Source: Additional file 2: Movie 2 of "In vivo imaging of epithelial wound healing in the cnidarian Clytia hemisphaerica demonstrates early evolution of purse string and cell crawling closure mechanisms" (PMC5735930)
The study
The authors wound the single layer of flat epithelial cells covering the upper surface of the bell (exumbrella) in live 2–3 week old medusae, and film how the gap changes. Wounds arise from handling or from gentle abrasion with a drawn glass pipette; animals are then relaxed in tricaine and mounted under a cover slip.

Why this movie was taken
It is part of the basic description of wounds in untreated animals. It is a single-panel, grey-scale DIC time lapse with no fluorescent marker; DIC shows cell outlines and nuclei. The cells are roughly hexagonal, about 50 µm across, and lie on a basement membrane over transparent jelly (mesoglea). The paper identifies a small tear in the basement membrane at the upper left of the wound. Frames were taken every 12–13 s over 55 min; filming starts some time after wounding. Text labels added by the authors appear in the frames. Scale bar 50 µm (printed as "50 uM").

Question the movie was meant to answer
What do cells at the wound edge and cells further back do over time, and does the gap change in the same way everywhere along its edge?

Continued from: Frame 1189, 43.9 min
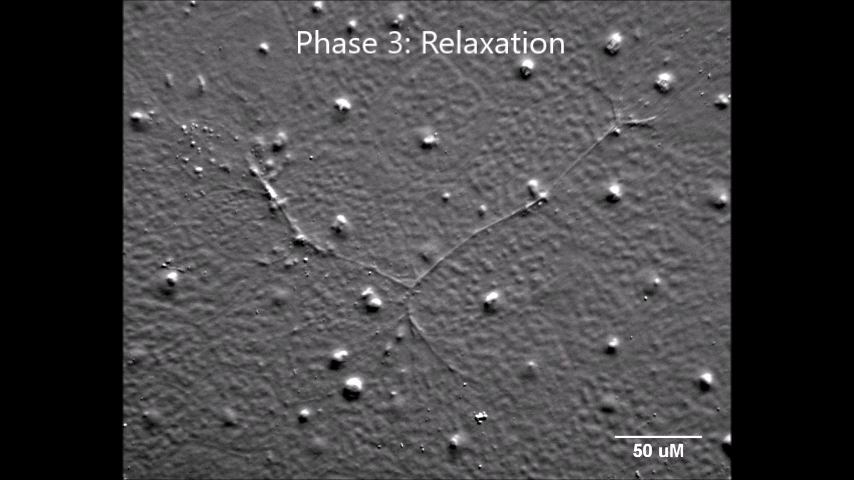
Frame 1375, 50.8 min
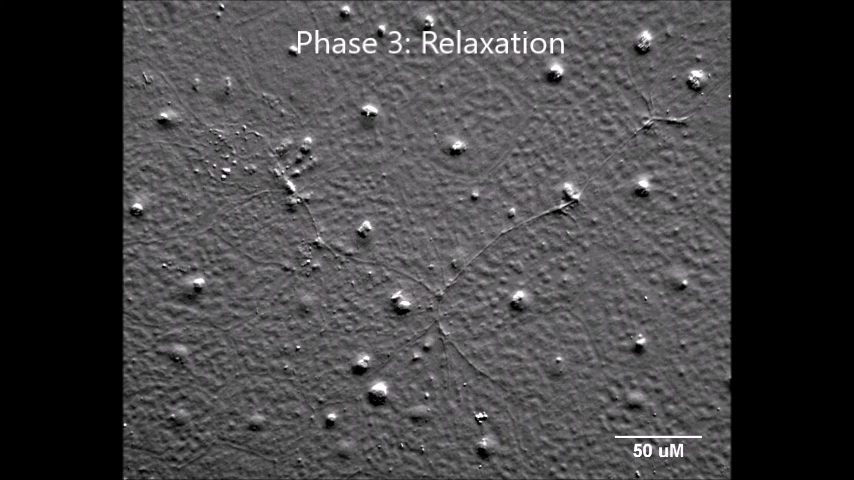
The closed epithelium keeps relaxing slowly, and the relaxation now includes the former tear. The thick, puckered seam there thins from about 46 min, and the remnants at the tear move roughly 10% farther from the next corner of the seam. The puckering I thought might be fixed in the basement membrane is therefore at least partly reversible.

The tear-side seam as a whole lengthens by roughly 8–10%. The right arm gains about 4%, nearly all between the three-cell vertex and the nucleus-like bump on it. Facing nuclei come about 6% closer across parts of that arm. Upper-cell nuclei beside the two long seams spread another 4–6% along the margin, while those near the arm's outer end move only about 1%. The joined margin and the cells along it are thus probably still unfolding as actomyosin tension falls, with the outer tissue almost settled.

The vertical contact keeps its length, about 17 µm, but becomes faint; focus varies here, so this alone does not show that the margin has flattened. Fan lines below it return with sharper focus, so some tension or leftover creasing probably persists. No gap reopens.

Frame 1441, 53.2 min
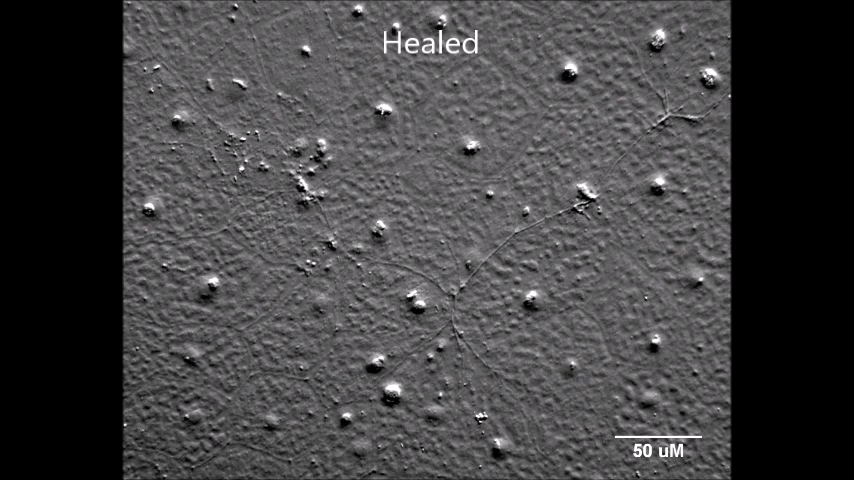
The epithelium is now a closed sheet close to mechanical rest, with only slow local adjustment left. Most nuclei keep their spacing to within about 2–3%, including those facing each other across the centre, so the cells behind have essentially settled. No contact opens.

The outer right end shows at most a slight change: the branched node shifts about 2 µm outward relative to nearby nuclei, and the seam between it and the nucleus-like bump lengthens by only about 2–4%, near the measurement limit. Residual unfolding as actomyosin tension falls could explain this, though outward pull by neighbouring cells would look the same.

The vertical contact keeps its length, about 17 µm, and is again a continuous line as focus sharpens, so its earlier faintness was at least partly focal. Near the former tear the seam stays thin, with remnants still clustered there. The fan lines below the centre also persist, so "healed" here means continuous and stable cover, with some creasing or tension probably remaining.

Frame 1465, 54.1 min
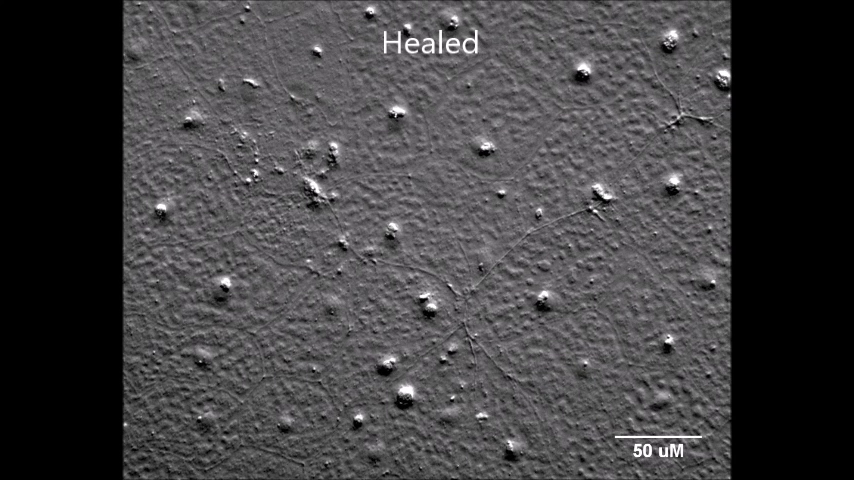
The closed epithelium is mechanically at rest on this time scale, with no measurable crawling, contraction or relaxation over the last minute. The whole specimen shifts by about 8 µm, but nuclei facing each other across the centre keep their spacing to within about 1%. The right arm also keeps its length, and the outer node stays the same distance from the nucleus-like bump, so the slow outward movement I described there does not continue measurably.

The vertical contact fades abruptly at about 53.5 min, together with a focus shift that also changes the remnants near the former tear, and it stays faint. No free lamellipodial edge or widening strip of bare matrix appears there, so this is probably focal, as in its earlier fading, rather than a reopening. DIC cannot prove that the junction is intact.

The fan lines below the centre persist, so some tension or residual creasing probably outlasts closure.

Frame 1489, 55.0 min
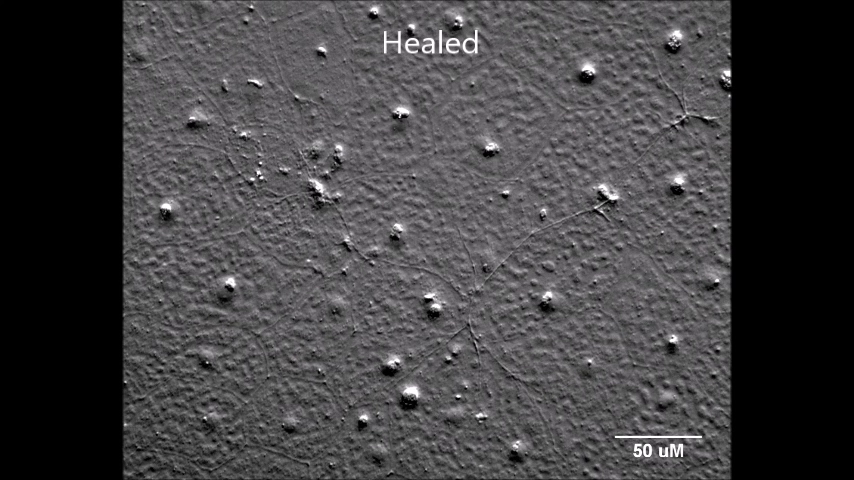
The closed epithelium ends the movie at rest. Nuclei, seams and the remnants at the former tear all shift together by about 3 µm, while nuclei facing each other across the centre, and the outer node relative to the nucleus-like bump, keep their spacing to within about 1–2%. The cells are therefore not measurably crawling, contracting or relaxing.

Boundaries among the cells behind and beside the tear sharpen with focus, yet the vertical contact stays faint. My focal explanation is thus less certain: the contact may lie at another height or have become too thin and flat for DIC. No free lamellipodial edge or widening gap suggests reopening.

Fan lines below the centre persist, so some creasing or tension probably outlasts closure. Overall, marginal cells closed the main gap by lamellipodial crawling and zippering, while the tear was gathered shut without visible lamellipodia. Cells behind deformed but stayed joined, then largely recovered, probably as actomyosin tension fell.

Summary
The exumbrellar epithelium restores its cover by crawling, joining and contracting, then relaxing, while its cells stay attached as a sheet. At 0 min, marginal cells already carry lamellipodia over exposed matrix, and by 7 min they have advanced, while debris on the matrix has also come about 10% closer. From about 7 to 13 min, opposing lamellipodia meet in the right-hand arm, and seams then zip inward from three directions. Joined margins shorten and throw the thin cells into comb-like folds, strongest around 20–22 min. The last gap closes at 21–21.5 min, at a three-cell vertex. The basement membrane tear shrinks separately, from about 65 × 55 µm to no resolvable opening by about 15 min, without visible lamellipodia crossing it. Folds thin out along the older seams from about 25 to 33 min and around the vertex by about 42 min, and the sheet is nearly at rest by 53–55 min. Rising and falling actomyosin tension probably drives the folding and relaxation. DIC shows neither the motor nor the junctions, but the study's blebbistatin-treated wound zips without this contraction, so myosin is probably needed for it.

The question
The movie answers what the cells do clearly, but why only partly. Edge cells extend lamellipodia and crawl (0–7 min), join and zipper (7–21 min), shorten and buckle along the seams (from about 13 min, strongest near 20), then unfold (25–50 min). Cells further back stay joined; they are drawn inward, some lengthening toward the gap (13–20 min), and later largely settle. Closure is not uniform: narrow arms join before the wide centre, and the tear is gathered shut with radial folds (4–15 min). The cell that reaches the tear's rim does so with a thick edge, although it carries a lamellipodium over intact matrix nearby. Missing substrate could explain that difference; one wound cannot prove it, but the study's other torn wound and later Clytia work (PMC13329811) show the same behaviour. Filming also began after wounding, so the first responses are unseen.

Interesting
First, strong folding follows contact: seams buckle after lamellipodia meet, and the vertex folds last. I am fairly sure of the order, despite focus changes, but not of the cause. Contact itself may not be the trigger, because the tear contracts without it; later Clytia work proposes that contraction starts when lamellipodia run out of exposed basement membrane (PMC13329811). Live actin and myosin labels, with brief myosin inhibition after contact, would separate these ideas.

Second, the puckering at the tear largely reverses after about 46 min, although remnants stay clustered there. The membrane may have been pulled together temporarily rather than permanently scarred. I am moderately sure of the reversal and unsure about the membrane. Labelling laminin or collagen and following the tear for hours would show whether it is repaired.

Third, tension seems to fall unevenly: older seams lengthen from about 25 min while cells are still drawn in across the tear-side seam until about 33 min and across part of the right arm until about 50 min, and a node at the right arm's end sharpens at 34–35 min. Contact age and pull from neighbouring cells may both matter. I am confident of the shape changes, less of the tension. Laser cuts at the node, seams and vertex, comparing recoil over time, would measure it.

